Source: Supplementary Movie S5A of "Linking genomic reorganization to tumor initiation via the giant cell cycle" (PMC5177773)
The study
The authors treat human ovarian cancer cell lines with the microtubule drug paclitaxel (500 nM, overnight, 16–18 h), return them to regular medium, and follow the surviving polyploid giant cancer cells for up to 31 days by live imaging, flow cytometry and chromosome analysis.

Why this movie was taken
It is one of a set tracking the fate of single giant cells after the drug; here the cell followed is a giant cell with one nucleus. Hey cells carry histone H2B-mCherry (red, chromatin/nuclei; called H2B-RFP in the supplement) and α-tubulin-EGFP (green, microtubules and spindle). Both colours are overlaid in a single panel. Time-lapse fluorescence microscopy, 10 min between frames, about 10.5 h in total (64 frames). According to the matching figure, recording began on day 7 of the experiment. No clock is printed. Scale bar 50 µm.

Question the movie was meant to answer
What happens over time to the chromatin, microtubules and size of a mononucleated giant cell after paclitaxel, and to any cells that arise from it?

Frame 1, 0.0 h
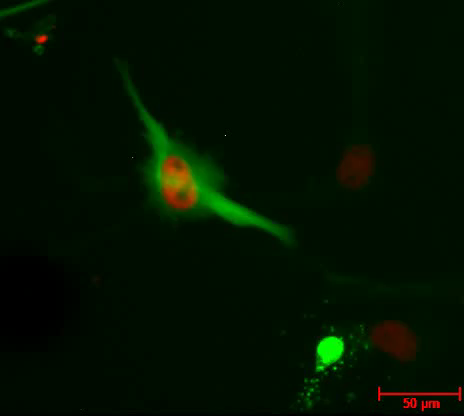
The cell being followed is a Hey ovarian cancer cell that survived overnight paclitaxel and has had about a week to recover. Paclitaxel binds β-tubulin and stabilises microtubules, so a spindle cannot work normally. Cells arrested in mitosis may die or slip back into interphase without dividing, keeping their duplicated genome; repeated rounds produce polyploid giants. H2B-mCherry reports the chromatin and α-tubulin-EGFP the microtubules, so together they can show whether this giant stays in interphase, dies, or condenses its chromosomes, builds a spindle and divides, and what daughters it leaves.

The giant is now in interphase. Its single oval nucleus, roughly 20 by 34 µm, holds decondensed chromatin with dark holes that are probably nucleoli, and there is no spindle or chromosome plate. Tubulin fills two long, opposed processes spanning about 150 µm, so the cell is attached and spread, with its microtubules probably bundled along these arms. The nucleus covers more than twice the area of an untreated Hey nucleus (about 220 µm² in the study's control movie), which fits polyploidy, but DNA content cannot be read from it.

Two neighbours have large, dim interphase nuclei and little visible tubulin, probably reflecting low reporter expression. The compact, intensely tubulin-EGFP-positive body among scattered puncta, without visible H2B, and the small condensed chromatin fragment near the cell's upper process are probably remnants of dead cells.

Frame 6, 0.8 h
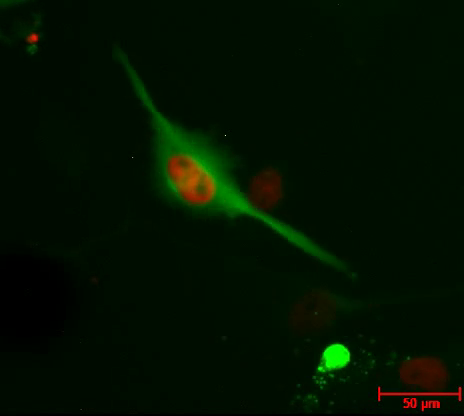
The giant stays in interphase and elongates, so the cell can still polarise and remodel its cytoskeleton a week after paclitaxel. Its tubulin-filled lower process pushes out roughly 40 µm, over half of that in the first 10–20 minutes, then narrows and advances slowly. The opposite arm lengthens only slightly, taking the cell from about 160 to 200 µm tip to tip. Actin-driven protrusion probably leads, with microtubules filling and supporting the arm. The nucleus shifts several micrometres toward that process and turns along the cell's long axis, presumably moved by cytoskeletal forces. Its chromatin remains decondensed, the nucleolus-like holes persist and no spindle forms.

The dim neighbours are also motile: one nucleus travels over 50 µm and stops beside the giant's lower arm, while a third cell enters at up to about 3 µm/min. That third nucleus follows the faint tubulin strand visible at the start, probably its own leading process. Approach alone does not show fusion.

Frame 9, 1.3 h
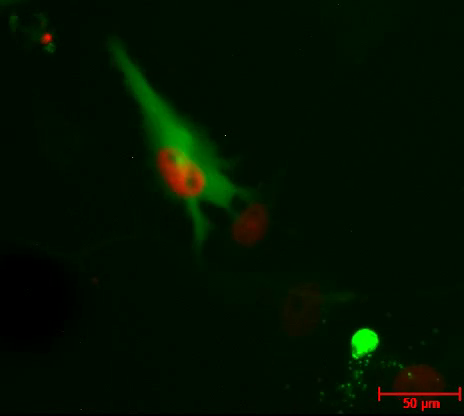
The giant drops its longest arm and starts to repolarise, still in interphase. The lower process retracts by about 45 µm in the first 10 minutes, leaving a thin, faint strand, and is gone by 20 minutes, its tubulin merging into a blunt cell end. Such speed suggests that adhesions at the tip let go and actomyosin tension pulled the arm in, with its microtubules disassembling or being swept back. By 1.3 h that end sends out several new processes, one reaching roughly 35 µm from beside the nucleus.

The opposite arm briefly shortens, then re-extends and thickens, while the nucleus shifts about 8 µm back toward it, so cytoplasm is probably flowing that way. The dim neighbour's nucleus crosses the retracting arm's path during the collapse. Contact may have triggered retraction, as in contact inhibition of locomotion, but the timing alone cannot prove it. Both nuclei remain separate, with no sign of fusion, and the giant's chromatin stays decondensed.

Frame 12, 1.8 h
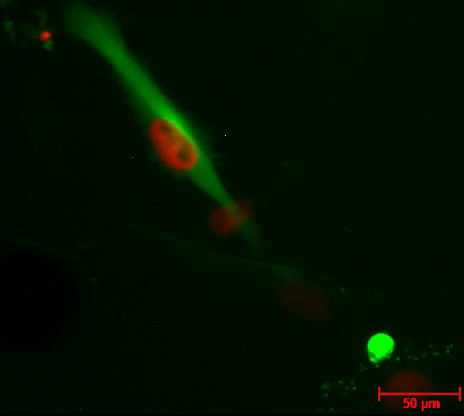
The giant resolves its competing protrusions into a single axis and migrates, still in interphase. Its upper arm advances roughly 30 µm and its tip broadens into a fan, probably a lamellipodium-like leading edge. The nucleus follows by about 15 µm, presumably pulled by actomyosin and microtubule motors. At the other end, the side processes are withdrawn by 1.7 h, leaving one tapering arm. That arm then shoots out over 20 µm in the last 10 minutes, so the giant is again bipolar and about 185 µm long.

The new arm crosses the dim neighbour's nucleus, which changes from oval to notched and then two-lobed at the crossing. The neighbour is probably being squeezed past the arm; its H2B stays diffuse, so this does not look like mitosis, and the overlap does not demonstrate fusion. The third cell's nucleus barely moves but reorients, as its tubulin becomes visible as a long strand running toward the giant's side. The giant's chromatin remains decondensed.

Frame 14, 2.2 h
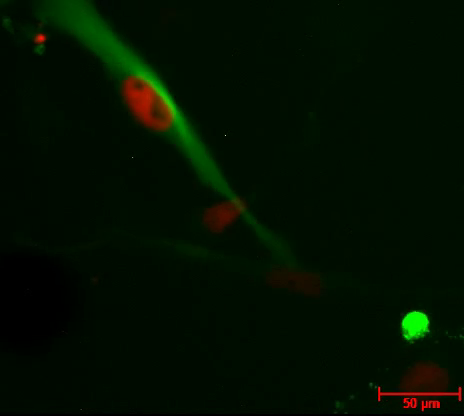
The giant is migrating strongly while still in interphase. Its nucleus travels about 30 µm toward the upper arm, roughly 1.5 µm/min in both 10-minute steps, and the broad leading end passes out of view. Tubulin is densest along one flank of the nucleus, probably a microtubule bundle bypassing it. The rear does not retract: its tip extends another 20 µm or so the opposite way, and the arm thins where it crosses the dim neighbour. The giant is therefore being stretched between two ends, probably by continued rear protrusion or adhesion. Its chromatin remains decondensed, with no spindle.

The neighbour's nucleus loses its notch and becomes a wedge tapering toward the arm, supporting mechanical deformation over division. The third cell's nucleus moves about 13 µm to meet the giant's rear tip and lengthens along its own strand, where a tubulin-rich swelling moves away from it, probably redistributing cytoplasm. The nuclei remain separate, and overlap alone does not show fusion.

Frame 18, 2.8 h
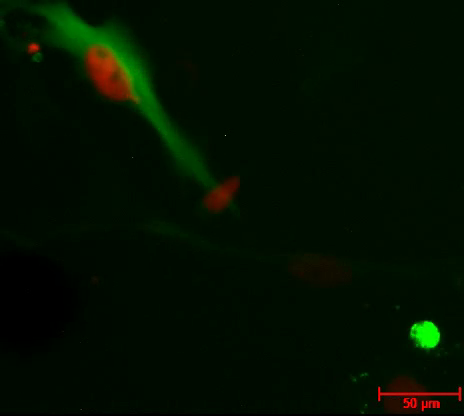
The giant completes a migration step by releasing its rear, still in interphase. Its nucleus first moves about 18 µm in 10 minutes, then slows to 8 and then about 3 µm per step, so the stretched cell was probably under rising tension. After 2.5 h the rear tip pulls away from the third cell and retracts roughly 35 µm in 20 minutes, presumably as adhesions fail and actomyosin contracts. Tubulin-filled cytoplasm then bulges beside the nucleus.

As the rear recoils, an H2B-positive knob appears at the nucleus's trailing pole, and by 2.8 h it is a tapered tail several micrometres long along the tubulin bundle. It may be a nuclear bud, or chromatin drawn out by cytoskeletal pulling. However, the knob arrives with extra signal: the trailing nucleolus-like hole fills in at 2.7 h and total H2B over the nucleus rises by about 6%. That is also what a second nucleus overlapping the giant's from above or below would give, so its origin stays open. The tail has not separated, and the chromatin shows no mitotic condensation.

The neighbour's nucleus narrows and now lies across the thin rear arm. The third nucleus moves off, showing that its earlier contact with the giant did not lead to nuclear merging.

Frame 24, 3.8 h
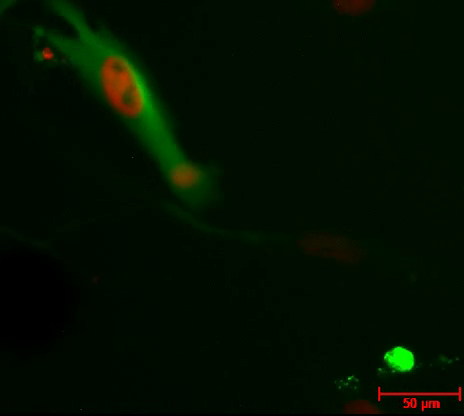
A second, small H2B-positive nucleus comes away from the giant's nucleus without any mitosis, and whether it budded is uncertain. The tail at the trailing pole gathers into a bright bead about 6 µm wide by 3.2 h and is separate by 3.3 h. The sequence has the form of a nuclear bud, but the H2B signal does not balance as a bud should. The giant's nucleus ends with as much H2B as it had before the knob appeared, and its filled nucleolus-like hole reappears. Meanwhile the small body reaches about a fifth of the giant's signal, doubling between 3.3 and 3.8 h, faster than synthesis should allow. A small cell's nucleus emerging from above, below or inside the giant would explain this more easily, although focus changes limit such accounting.

The body grows dimmer and rounder, to about 15 µm across. Between 3.7 and 3.8 h it travels roughly 35 µm to the giant's rear end, by transport or cytoplasmic flow within the giant, or as a cell crawling over it. Fainter tubulin then spreads around it at the giant's blunt rear.

The main nucleus stays decondensed and similar in size, no spindle forms, and the front forks into two arms. The dim neighbour's nucleus moves clear of the rear by 3.0 h, confirming that crossing was not fusion.

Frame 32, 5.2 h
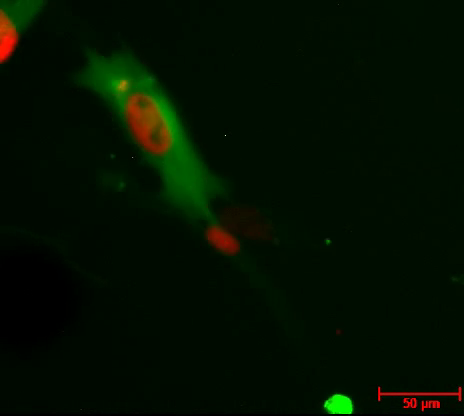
The small nucleus leaves the giant's tubulin-rich body and behaves like the nucleus of a separate, low-tubulin cell. By 4.0 h it lies beside the rear, in a patch of much fainter tubulin. It then keeps to the rear tip and by 5.2 h is an elongated oval of about 22 by 12 µm, joined to the giant's tubulin by only a narrow neck. A faint tubulin strand becomes visible beyond it, probably its own process. This fits a budded daughter departing, but its scarce tubulin and continued gain in H2B signal, while the giant's nucleus loses none, favour a small neighbour that had slid across the giant. Neither cytoplasmic separation nor parentage is proven.

The giant itself reverses, still in interphase. Its long front arm collapses between 4.7 and 5.0 h as another bright cell comes into view, perhaps through contact inhibition. Its nucleus shifts about 30 µm rearward with its chromatin unchanged, and the rear broadens. The condensed chromatin remnant now overlaps the giant, so it may be attached or engulfed. The very dim third cell approaches within 40 minutes, its nucleus overlapping the small one by 5.2 h but remaining distinct.

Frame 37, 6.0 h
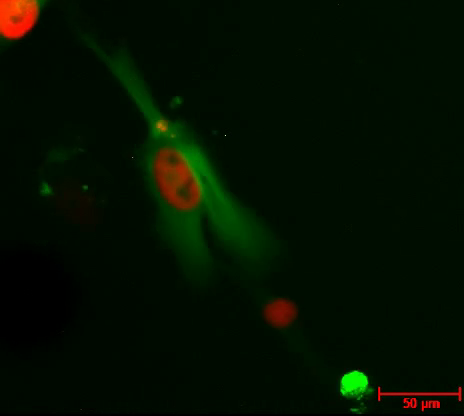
The giant completes its reversal of polarity in interphase, turning its former front into a trailing tail. Its nucleus moves about 38 µm toward the new front, over two-thirds of that in the last 20 minutes, while the spread old end narrows to a tail nearly 80 µm long. Loosening rear adhesions and actomyosin contraction probably drive this acceleration. The new front splits into two broad arms, perhaps competing protrusions.

The small nucleus keeps pace at about 1 µm/min, ending roughly 25 µm beyond the giant's nearest tubulin-rich arm. The narrow neck is gone, and the nucleus rounds up with faint tubulin on either side. At about 225 µm² it is the size of an untreated Hey nucleus. This strengthens the case for a separate motile cell but says nothing about its parentage, and a thin bridge could be missed.

The third cell's dim nucleus crosses the giant between 5.5 and 5.8 h, covering over 40 µm in one 10-minute step, and emerges intact on the other side without fusion. A whole cell can therefore slide across this giant. The condensed chromatin remnant travels about 34 µm with the giant, supporting attachment or engulfment.

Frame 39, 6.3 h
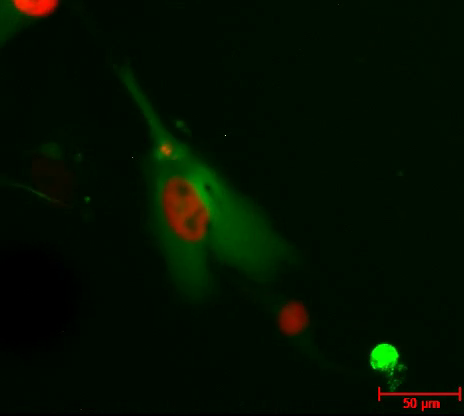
The giant keeps migrating in its new direction as a single interphase cell, with its rear now catching up with its front. Its nucleus advances about 19 µm at a nearly steady 1 µm/min, and both front arms gain roughly 10 µm. The tail tip recoils about 30 µm and the tail thins, probably through adhesion release and actomyosin contraction. One arm widens into a broad lobe and the cleft fills in near the nucleus, so that arm may be winning the competition. The nucleus gains a slight notch where it meets the cleft, probably deformation, but its chromatin stays decondensed and no spindle forms.

The small nucleus moves about 9 µm, then nearly stops, so the giant narrows the gap. Faint tubulin still runs ahead of it as a curved process, consistent with a separate, polarised cell of unproven parentage.

The third cell's nucleus moves about 22 µm further away after its crossing. The condensed chromatin remnant again travels with the giant, supporting attachment or engulfment.

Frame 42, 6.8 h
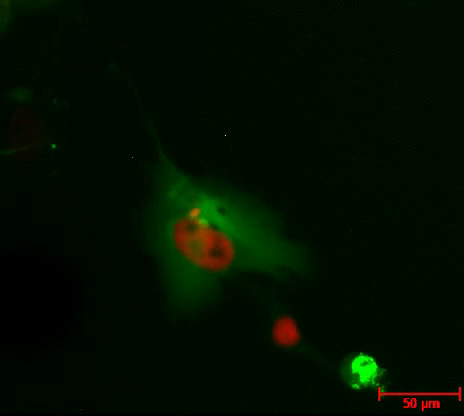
The giant finishes emptying its tail into the cell body, still in interphase. Its nucleus advances about 24 µm at 0.6–0.9 µm/min and turns more obliquely. The tail fades to a faint thread instead of recoiling whole, suggesting that its cytoplasm and microtubules drained forward and left a retraction fibre. The front arms barely advance, but the cleft between them fills in, consistent with a lamella spreading. Nucleolus-like holes persist and no spindle forms.

The condensed chromatin remnant moves about 43 µm, nearly all after 6.5 h, catching up with the nucleus and reaching its edge. This favours engulfment followed by dynein-driven transport toward the cell centre, though surface carriage remains possible.

The small nucleus moves about 8 µm, slips partly back, then stops and becomes slightly smaller. Its faint process intermittently lines up with the tubulin-rich remnant, which shifts to and fro, perhaps tugged by it. Very faint tubulin also lies between it and the giant, so a thin connection cannot be excluded.

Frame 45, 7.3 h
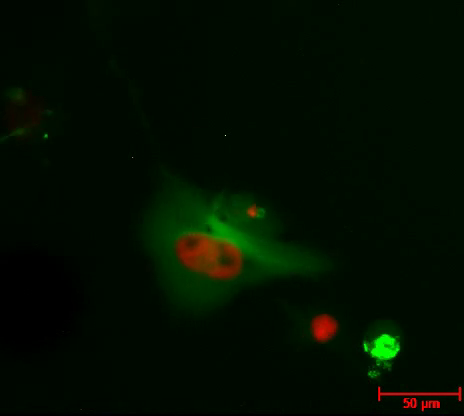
The giant slows and spreads, still in interphase: its nucleus moves only about 8 µm in 30 minutes and turns along the right-hand arm. The cell lets go of its retraction fibre by 7.2 h, and the former rear becomes a rounded flank. Tubulin concentrates into a band beside the nucleus, running into an arm that gains roughly 12 µm, so microtubules are probably bundling along a renewed axis. The nucleus is slightly waisted, perhaps squeezed by this band, but its chromatin stays decondensed and no spindle forms.

The condensed chromatin remnant reverses course, moving about 29 µm outward between 7.0 and 7.2 h with a small tubulin ring beside it. This weakens my dynein-only account; kinesin could carry an engulfed vesicle outward, but surface carriage also fits.

The small nucleus moves about 24 µm away at a steady 0.8 µm/min, trailing faint tubulin toward the giant, which supports an independently motile cell. The tubulin-rich remnant jumps about 17 µm and turns in the last 10 minutes, probably pushed by that cell's unseen front.

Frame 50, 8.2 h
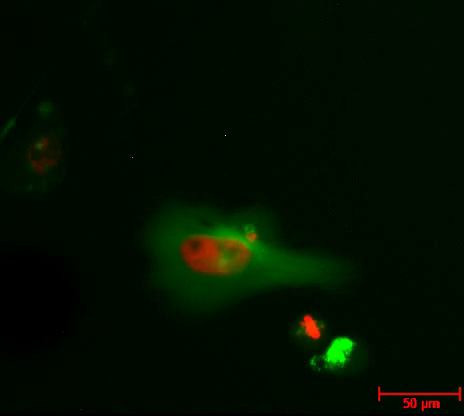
The small cell enters mitosis while the giant stays in interphase. Its chromatin is still smooth at 7.8 h, becomes clumped as the cell rounds up by 8.0 h, and by 8.2 h forms an irregular plate about 16 µm long, with faint tubulin on both sides and some chromatin off the plate. This fits prometaphase to early metaphase, with a probably bipolar spindle still aligning chromosomes. If this cell budded about five hours ago, it probably inherited replicated DNA and centrosomes; a pre-existing neighbour remains the simpler explanation. The tubulin-rich remnant travels with it during its roughly 20 µm final shift, so it is probably attached.

The giant's nucleus barely moves, while its arm gains about 13 µm and its old rear flank draws in. The condensed chromatin remnant and its tubulin ring return about 15 µm to the nuclear edge, mostly after 7.8 h, consistent with bidirectional transport of an engulfed body.

The third cell, which crossed the giant earlier, abruptly changes too: its smooth, dim nucleus breaks into bright clumps and strands at 8.2 h while tubulin appears through its cell body. This looks like chromosome condensation at mitotic entry, though rounding into focus could add to it.

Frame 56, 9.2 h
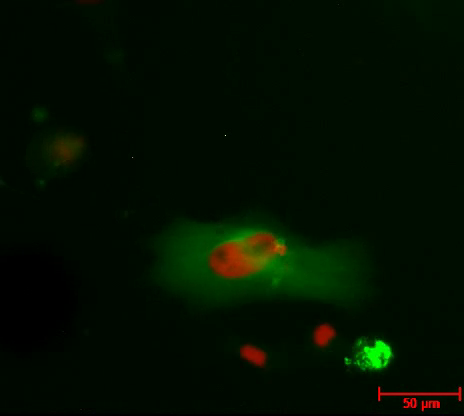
The small cell completes a bipolar mitosis. Most of its stray chromatin joins a tight metaphase plate by 8.3 h, but one faint H2B speck stays about 10 µm to one side at 8.3 and 8.5 h, so a chromosome or fragment probably remained unaligned. By 8.7 h two chromatin masses lie about 20 µm apart, linked by faint tubulin, probably the central spindle or midbody, and the speck is no longer distinct. Checkpoint release presumably let separase cut cohesin. Anaphase came within about 40 minutes of visible condensation, against about an hour in an untreated Hey cell of the same study, and the masses carry equal H2B signal, so this spindle was neither delayed nor grossly unequal. Both masses are enlarged and dim by 8.8 h as chromatin decondenses, then move to about 45 µm apart as the daughters presumably respread and migrate. Cytokinesis is likely, though membranes are unseen and parentage remains unproven.

The giant stays in interphase. Its nucleus moves about 17 µm into the widening arm and becomes markedly waisted, by squeezing or perhaps early budding. The condensed remnant stays at its leading pole, supporting perinuclear engulfment.

The third cell rounds up by 8.3 h around a compact chromatin mass overlain by concentrated tubulin. The mass turns irregular, then blurred, and never splits. This suggests mitosis without segregation, although rounding out of focus could look similar.

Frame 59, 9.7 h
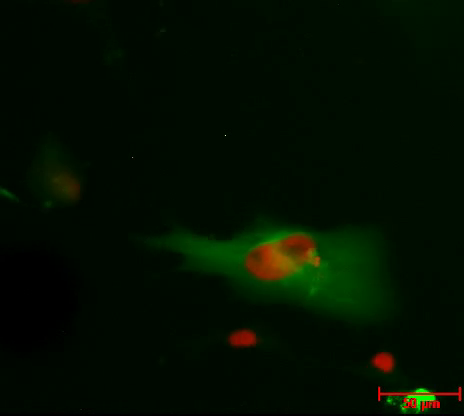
The giant turns its uneven shape into a clear front and tail and migrates again, still in interphase. Its nucleus moves only about 4 µm in the first 10 minutes, then 9–10 µm per step, as its blunt rear hollows out and tapers into a thin tail. The broad front gains about 15 µm, so lamellar spreading with actomyosin contraction behind the nucleus probably drives this step. The waist persists without deepening, and tubulin signal overlies it; this fits indentation by a microtubule bundle better than budding in progress. The condensed remnant travels ahead of the nucleus, again supporting engulfment.

The daughters separate from about 45 to 90 µm. One covers roughly 40 µm, fast then slowing, while the tubulin-rich remnant moves ahead of it, probably attached or pushed. Faint tubulin between them, clear at 9.3 h, becomes patchy and hard to trace, so abscission is plausible but unproven. Both nuclei look like intact interphase nuclei.

The third cell moves about 21 µm and respreads from round to elongated, with one undivided nucleus. If it did enter mitosis, it has probably slipped back to interphase without segregating its chromosomes, the kind of exit thought to produce polyploid giants. Blurred chromatin keeps this uncertain.

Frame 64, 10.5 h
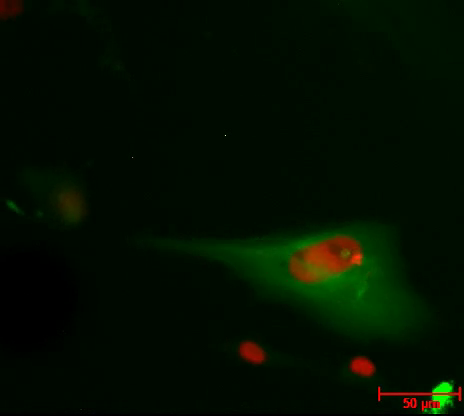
The giant ends the recording as one migrating interphase cell. Its nucleus advances about 28 µm, roughly 4–7 µm per step, while the lower front gains over 20 µm. The tail tip barely moves, so the tail stretches thin, as expected when the front pulls against lingering rear adhesion. The nuclear waist relaxes into a nearly smooth oval, supporting reversible mechanical deformation and arguing against active budding. The nucleus catches up with the condensed remnant; the tubulin ring now overlaps it, probably above, below or in a surface fold.

One daughter reverses after 9.8 h, covers about 29 µm toward its sister in 20 minutes, then partly retreats; their spacing falls from 90 to under 70 µm. Faint tubulin between them suggests a residual bridge or their own processes, so abscission remains unproven. The tubulin-rich remnant moves the opposite way, weakening my attachment reading.

Over 10.5 h, the giant never visibly enters mitosis, yet its nuclear profile has grown by about 60% and its total H2B signal by about a third. This fits growth in interphase, perhaps an endocycle, but does not measure DNA. The small cell divides, but its budded origin remains unproven.

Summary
A Hey cell that survived paclitaxel persists as a motile, mononucleated giant, while a small cell beside it divides. The giant stays in interphase for 10.5 h, with decondensed H2B-mCherry chromatin and no spindle. Its tubulin-filled arms extend, retract and reverse polarity, presumably through actin protrusion, adhesion turnover and actomyosin contraction. It migrates one way until about 2.8 h, reverses between 4.7 and 6.0 h, spreads by 7.3 h, then repolarises and migrates again from 9.2 h.

At 2.7–2.8 h, as the rear recoils, an H2B-positive tail forms on the nucleus. It becomes a separate body by 3.3 h and lies beside the giant's rear by 4.0 h. By 6.0 h it moves as the nucleus of a low-tubulin cell. That cell condenses its chromatin at 8.0 h, forms a metaphase plate by 8.3 h with one speck left off it, and segregates two equal masses by 8.7 h. Its daughter nuclei return to interphase and stay separate. Neighbouring nuclei cross the giant without visible fusion. One of them, the third cell, rounds up with clumped chromatin at 8.2–8.3 h, then respreads undivided, probably a failed mitosis.

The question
This movie answers partly. The giant survives, moves and remains mononucleated, with interphase chromatin and no spindle (0.0–10.5 h). Its nucleus grows from about 34 to 47 µm long and by about 60% in area, and its tubulin footprint, when wholly in view, widens from about 3,000 to 5,400 µm². Total H2B signal rises by about a third, so flattening alone does not explain the change, but neither DNA nor volume is measured.

The 2.7–4.0 h frames have the form of a nuclear bud, which is how the study's legend reads them, and the 8.0–8.8 h frames show the small cell dividing with an apparently bipolar spindle. Its parentage is unproven. The giant's H2B signal rises while the body is attached and returns to its earlier level, not below it, when the body leaves, as expected if a neighbour's nucleus had overlapped it. Abscission of the daughters is unseen.

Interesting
1. The possible bud becomes mitotically competent. If truly derived from the giant, it would give a normal-sized, dividing cell without the giant entering mitosis, although it would need a workable genome and centrosomes. My confidence is low, because the giant loses no measurable H2B while the small nucleus reaches over a quarter of the giant's signal. Photoconverting H2B in the giant alone, confocal imaging with membrane and lamin markers, and sequencing of isolated progeny would test parentage and content.

2. The giant may engulf a dead-cell fragment. The condensed H2B remnant travels with the cell from about 5.2 h, moves to and from the nucleus, and carries a tubulin ring. Confidence is moderate for association, low for uptake. Confocal z-stacks, LAMP1 or pH reporters and dynein inhibition would separate engulfment from surface carriage.

3. The nucleus grows without mitosis while becoming waisted, then smooth (7.3–10.5 h). Reversible deformation is likely; growth by an endocycle is plausible, because most of the H2B rise comes after 7 h, while a dead fragment's H2B stays steady. More H2B-mCherry expression or a focus change could contribute. Z-stacks, a PCNA reporter and acute nocodazole or blebbistatin could distinguish replication, flattening and cytoskeletal squeezing.

